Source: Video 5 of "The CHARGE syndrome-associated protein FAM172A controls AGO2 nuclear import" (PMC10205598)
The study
The authors examine how AGO2, a small RNA-binding protein, is distributed between cytoplasm and nucleus, and whether FAM172A, a protein associated with CHARGE syndrome, and its phosphorylation state have any part in this. They use mouse cells and patient-derived cells.

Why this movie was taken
It is one of a set of live confocal recordings comparing versions of FAM172A. Living mouse N2a neuroblasts were co-transfected with AGO2 and FAM172A, each fused to one non-fluorescent half of the yellow fluorescent protein Venus. Green signal (BiFC) appears where the two halves have joined, so it reports AGO2–FAM172A complexes. Here FAM172A is "phosphodead": two aspartates in a candidate site for the kinase CK2 were changed to glutamines. Cells received leptomycin B (LMB), which blocks CRM1-dependent nuclear export. Single panel, no nuclear marker shown. The paper states imaging every 20 min for 5 h; no clock or scale bar is printed in the supplied frames.

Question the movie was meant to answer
Where in the cell is the BiFC signal with phosphodead FAM172A, and does its nuclear versus cytoplasmic distribution change during LMB treatment?

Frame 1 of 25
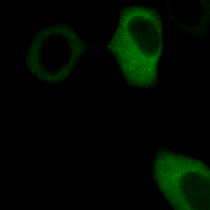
In these N2a neuroblasts, AGO2 complexed with phosphodead FAM172A sits almost entirely in the cytoplasm. AGO2 carries small RNAs that guide silencing, mainly in the cytoplasm, though it is also found in nuclei. Complexes this size need carriers to cross nuclear pores: importins bring cargo in, and CRM1 exports cargo bearing an export signal. CK2 recognises acidic residues near its target serine or threonine, so replacing the aspartates should weaken phosphorylation of FAM172A at this site. LMB closes the CRM1 exit. If complexes normally enter the nucleus and leave through CRM1, they should build up there; if they rarely enter, or leave by another route, little should change.

At this first time point, BiFC fills the cytoplasm fairly evenly and drops sharply at a smooth oval that is almost certainly the nucleus, given the lack of a nuclear marker. The two brightest cells have weak signal inside it, from a small nuclear pool or out-of-focus cytoplasm; the dimmer neighbour's nucleus looks empty, but its whole signal is low. Brightness probably differs because cells took up different plasmid doses. Since joined Venus halves rarely separate, as known from other work, the signal follows long-lived complexes and any newly formed ones.

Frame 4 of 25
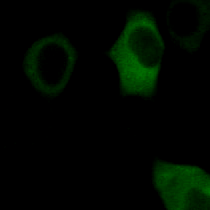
The complexes stay cytoplasmic: in the brightest and the dim cell BiFC still drops sharply at the nuclear edge, and the weak signal inside the brightest cell's nucleus has not risen. The other bright neighbour's nuclear edge has blurred and a second darker patch lies beside it, so the focal plane probably cuts it differently and its apparent loss of contrast cannot be read as nuclear entry. Early in the recording there is therefore no sign of a rapidly shuttling pool being trapped. Slow entry could still show later, and a Venus-locked complex might import differently from free AGO2. Frames 2 and 3 repeat frame 1, so this is a single imaging step, about 20 min at the stated interval.

The cells themselves are active. The dim cell has lost the tapered pole and thin process that pointed toward its bright neighbour, which keeps only a short tip. The process probably retracted as neuroblasts remodel their actin and microtubules, though it may have left the focal plane. All the cells shifted together, which points to stage drift rather than migration. The two bright cells' cytoplasm is slightly dimmer while the dim cell's is unchanged, which fits focus better than lost complexes.

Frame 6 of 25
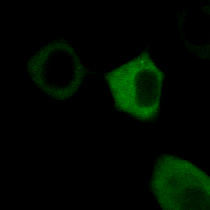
The complexes still stay out of the nucleus while the brightest neuroblast migrates as a whole. In a single imaging step, about 20 min at the stated interval, its rear edge withdraws by nearly a nuclear length and its front advances by about half of one, far more than the dim cell shifted, so this is not just drift. The nucleus is carried along with the body; within the cell it moves only from somewhat behind the middle to the centre. The withdrawn pole has narrowed to a point with a faint thread, probably a retraction fibre still attached to the substrate. Actomyosin contraction at the rear probably drives the retraction and helps push the nucleus forward. BiFC remains sharply lower inside it, and its cytoplasm looks brighter, perhaps because the cell is more compact or the focus changed.

A small bright spot has appeared in the cytoplasm between nucleus and narrowed pole. AGO2 gathers in P-bodies in other cells, but one unmarked spot could equally be an aggregate or a vesicle.

The dim cell's thin process toward its neighbour is visible again, which weakens my earlier retraction reading: it may simply have left focus, though regrowth is possible.

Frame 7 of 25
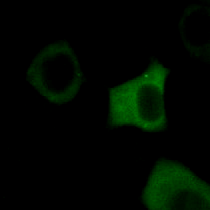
AGO2–FAM172A complexes remain cytoplasmic as the brightest neuroblast pulls its body away from its narrowed pole. Its nucleus again travels farther than the neighbouring cells shift, while the pole largely stays behind and broadens into a lobe with two corners. The edges between the cell's corners now curve inward, as expected when cortical actomyosin pulls against a few adhesions. The rear's earlier withdrawal has therefore slowed: the pole is still held and has respread. BiFC drops just as sharply at the displaced nucleus, so this reshaping has brought no visible nuclear build-up.

The cytoplasmic spot persists and moves with the nucleus, so it is probably a lasting structure, perhaps held in the perinuclear cytoskeleton. The dim cell has a fainter spot near its edge, already hinted at before; neither can be identified without a marker.

The thread between these two cells is no longer visible, leaving a stub on the dim cell. It may have broken, retracted or left focus.

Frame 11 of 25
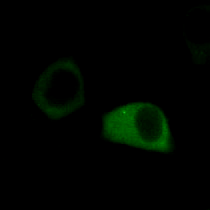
The AGO2–FAM172A complexes remain cytoplasmic while the brightest neuroblast releases its held pole. The lobe first collapses to a faint thread, probably a retraction fibre, which then disappears, leaving a smooth, rounded edge close to the nucleus. Loss of adhesion there would let actomyosin tension draw the cortex in. BiFC in this nucleus shows no clear rise, so even this large reshaping reveals no CRM1-dependent pool becoming trapped.

The persistent spot has moved from the pole side of the nucleus to the larger cytoplasm beside it. My suggestion that it is held in place near the nucleus is therefore weaker; transport or flow with the collapsing lobe would fit. A second spot appeared in the opposite corner but is now gone from view.

The dim cell moves while the faint cell's nucleus stays nearly still, so shared stage drift cannot explain this interval. The other bright neighbour is no longer visible, having migrated away, detached or left focus.

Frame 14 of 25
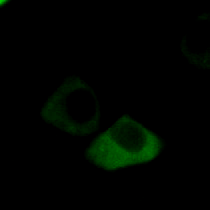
The AGO2–FAM172A complexes stay cytoplasmic while the two neuroblasts move toward each other. Their nuclei converge and the gap between the cells nearly closes, so stage drift cannot explain the approach, although all visible cells share some displacement. The brightest cell first draws out a thin trailing pole on its far side, then shortens it to a blunter edge, as expected when actomyosin pulls in a weakly attached rear. Its nucleus ends against a newly pointed edge, with most cytoplasm on the opposite side; the dim cell's nucleus shifts toward its neighbour. Motor pulling or cortical tension probably repositions both. Chance wandering could bring them together as easily as attraction.

BiFC in the brightest nucleus remains weak and the dim nucleus still looks empty, so continued LMB reveals no obvious trapped pool. The cytoplasmic spot persists, then becomes faint and diffuse, by dispersing or leaving focus. Another strongly labelled cell has just entered the field's edge, but its nucleus cannot be judged.

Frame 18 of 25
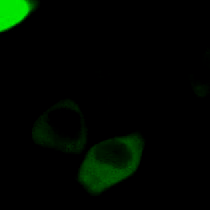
The AGO2–FAM172A complexes still stay in the cytoplasm, although the brightest neuroblast has reshaped again. Weak BiFC inside its nucleus falls slightly as its cytoplasm dims, so it gives no sign of CRM1 cargo being trapped. The parallel dimming would also fit a nuclear signal that is mostly out-of-focus cytoplasm. Bleaching or focus could dim both without any loss of complexes.

This cell withdraws the point beside its nucleus and draws out a corner on the side away from its neighbour. Its nucleus changes from roundish to a flatter oval under the smoothed edge, probably compressed by cortical tension. A small spot brightens beside the nucleus, then fades; it need not be the earlier one.

The two neighbours stop converging: their nuclei keep nearly the same spacing as both shift together, partly through drift. This weakens the case for attraction.

The entering cell is strongly labelled, but its signal is saturated and only part of it is in view, so nuclear exclusion cannot be judged there.

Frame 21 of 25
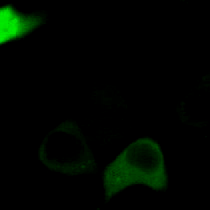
The AGO2–FAM172A complexes remain cytoplasmic as the two neighbouring neuroblasts separate, further weakening the idea that they attract each other. The brightest cell's nucleus jumps away from its neighbour early in the interval, then slows. The dim cell, the faint cell and the strongly labelled cell at the field's edge share a displacement in another direction, so drift cannot explain the separation.

As it moves, the brightest cell spreads into two corners with a deepening inward-curved edge between them, probably cortical tension pulling between adhesions. Its flattened nucleus becomes round again, so that deformation was reversible. A spot appears in the cytoplasm and then fades, while the dim cell shows small puncta near one corner; RNA granules, vesicles and aggregates all remain possible.

BiFC shows no clear rise in the brightest nucleus, and the dim nucleus still looks empty, so late LMB treatment reveals no trapped pool. The strongly labelled cell now tapers into a process, but still shows no readable nucleus.

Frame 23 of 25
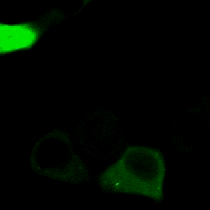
The AGO2–FAM172A complexes remain cytoplasmic while the brightest neuroblast fills in the inward-curved edge between its corners. One corner loses its narrow tip and rounds out toward the dim neighbour, while the other stays drawn out. Adhesion turnover and new protrusion probably let cytoplasm occupy the former gap. BiFC still drops at its nucleus, and the dim nucleus still looks empty, so no trapped pool appears.

The brightest cell's cytoplasmic spot becomes sharper and brighter at a similar position relative to the nucleus, with smaller puncta near the cortex. My earlier description of it fading was too final; it may persist and vary with focus. Local gathering of complexes is equally possible, but its identity remains open.

The strongly labelled cell's broad taper becomes a blunt end with a faint, longer process, apparently continuing as a thin thread. It may be extending a neurite or leaving a tether as its body contracts. A very faint cell, barely detectable between the two neighbours in the previous interval, now shows a round outline there, too dim to judge its nucleus.

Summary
AGO2 joined to phosphodead FAM172A stays mainly cytoplasmic in these N2a neuroblasts. AGO2 carries small RNAs that guide silencing. Complexes this large need importins to enter the nucleus, and some cargo leaves through CRM1, which LMB blocks, so CRM1-dependent shuttling should gradually trap complexes inside. No build-up appears from the first to the last frame, in the brightest or the dim cell. Many frames are repeats: the 25 hold only 14 distinct images, so at 20 min per image the movie covers about 4.3 h.

Meanwhile the cells remodel. By frame 6 the brightest cell has moved bodily, withdrawing its rear and carrying its nucleus along, and by frame 11 it has released its held pole. It then approaches the dim cell (frame 14), keeps its distance with a flatter nucleus (frame 18), and separates from it by frame 21, mostly in one 20-min step. Actomyosin tension and changing adhesions probably drive this. Diffuse BiFC dims over time, and bright cytoplasmic puncta recur.

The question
The movie answers it for these cells. BiFC is cytoplasmic, dropping sharply at the presumed nucleus. In the brightest cell the nuclear signal stays about 0.2 to 0.3 of the cytoplasmic signal throughout, with no upward trend, and some of that may be out-of-focus cytoplasm. The dim cell's nucleus looks empty throughout, but it sits at display black, so a small rise there would be hidden. In the companion movie with wild-type FAM172A under LMB, the same ratio starts near 0.3 and climbs to about 1, so a shift of that size would have been seen here. In the NLS-mutant companion, and in the one with a CK2 inhibitor, the nuclei also stay dark. Together these fit a need for the CK2 site in nuclear import, rather than export by another route, but each rests on very few cells, a failure to import cannot be watched directly, and there is no recording without LMB. The other bright neighbour's nuclear edge blurs from frame 4 before the cell is lost, and the strongly labelled cell is saturated, so neither can be judged.

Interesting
First, small puncta recur in the brightest cell's cytoplasm (frames 6 to 16 and 19 to 25). From frame 19 on, one keeps nearly the same place relative to the nucleus, so it is probably one structure; the earlier ones cannot be linked to it with confidence. They could be P-bodies gathering silencing complexes, vesicles or overexpression aggregates. Co-imaging DCP1A and lysosomal markers, with z-stacks and endogenously tagged AGO2, would test this.

Second, diffuse BiFC dims by roughly a third in the brightest cell, most clearly between frames 11 and 19, and by about half, more steadily, in the dim cell. Because joined Venus halves do not readily separate (PMC6597557), complexes might be degraded faster than they are made. Bleaching or focus is at least as likely; the wild-type companion cell brightens instead, but its settings and changing shape may differ. Proteasome inhibition, a stable fluorescent reference and unexposed control fields would separate these.

Third, the brightest cell's nucleus is moved and reshaped repeatedly, narrow at frames 6 and 7, flattened at 18 and rounder at 21, without visible BiFC entry. Its barrier to these complexes probably withstands this mild deformation; confidence is moderate because only one cell shows it. In SH-SY5Y neuroblastoma cells, lowering lamin A lets AGO2 into the nucleus (PMC11381323), so comparing normal and lamin A-depleted cells under controlled compression, with a nuclear-envelope marker, would test it.

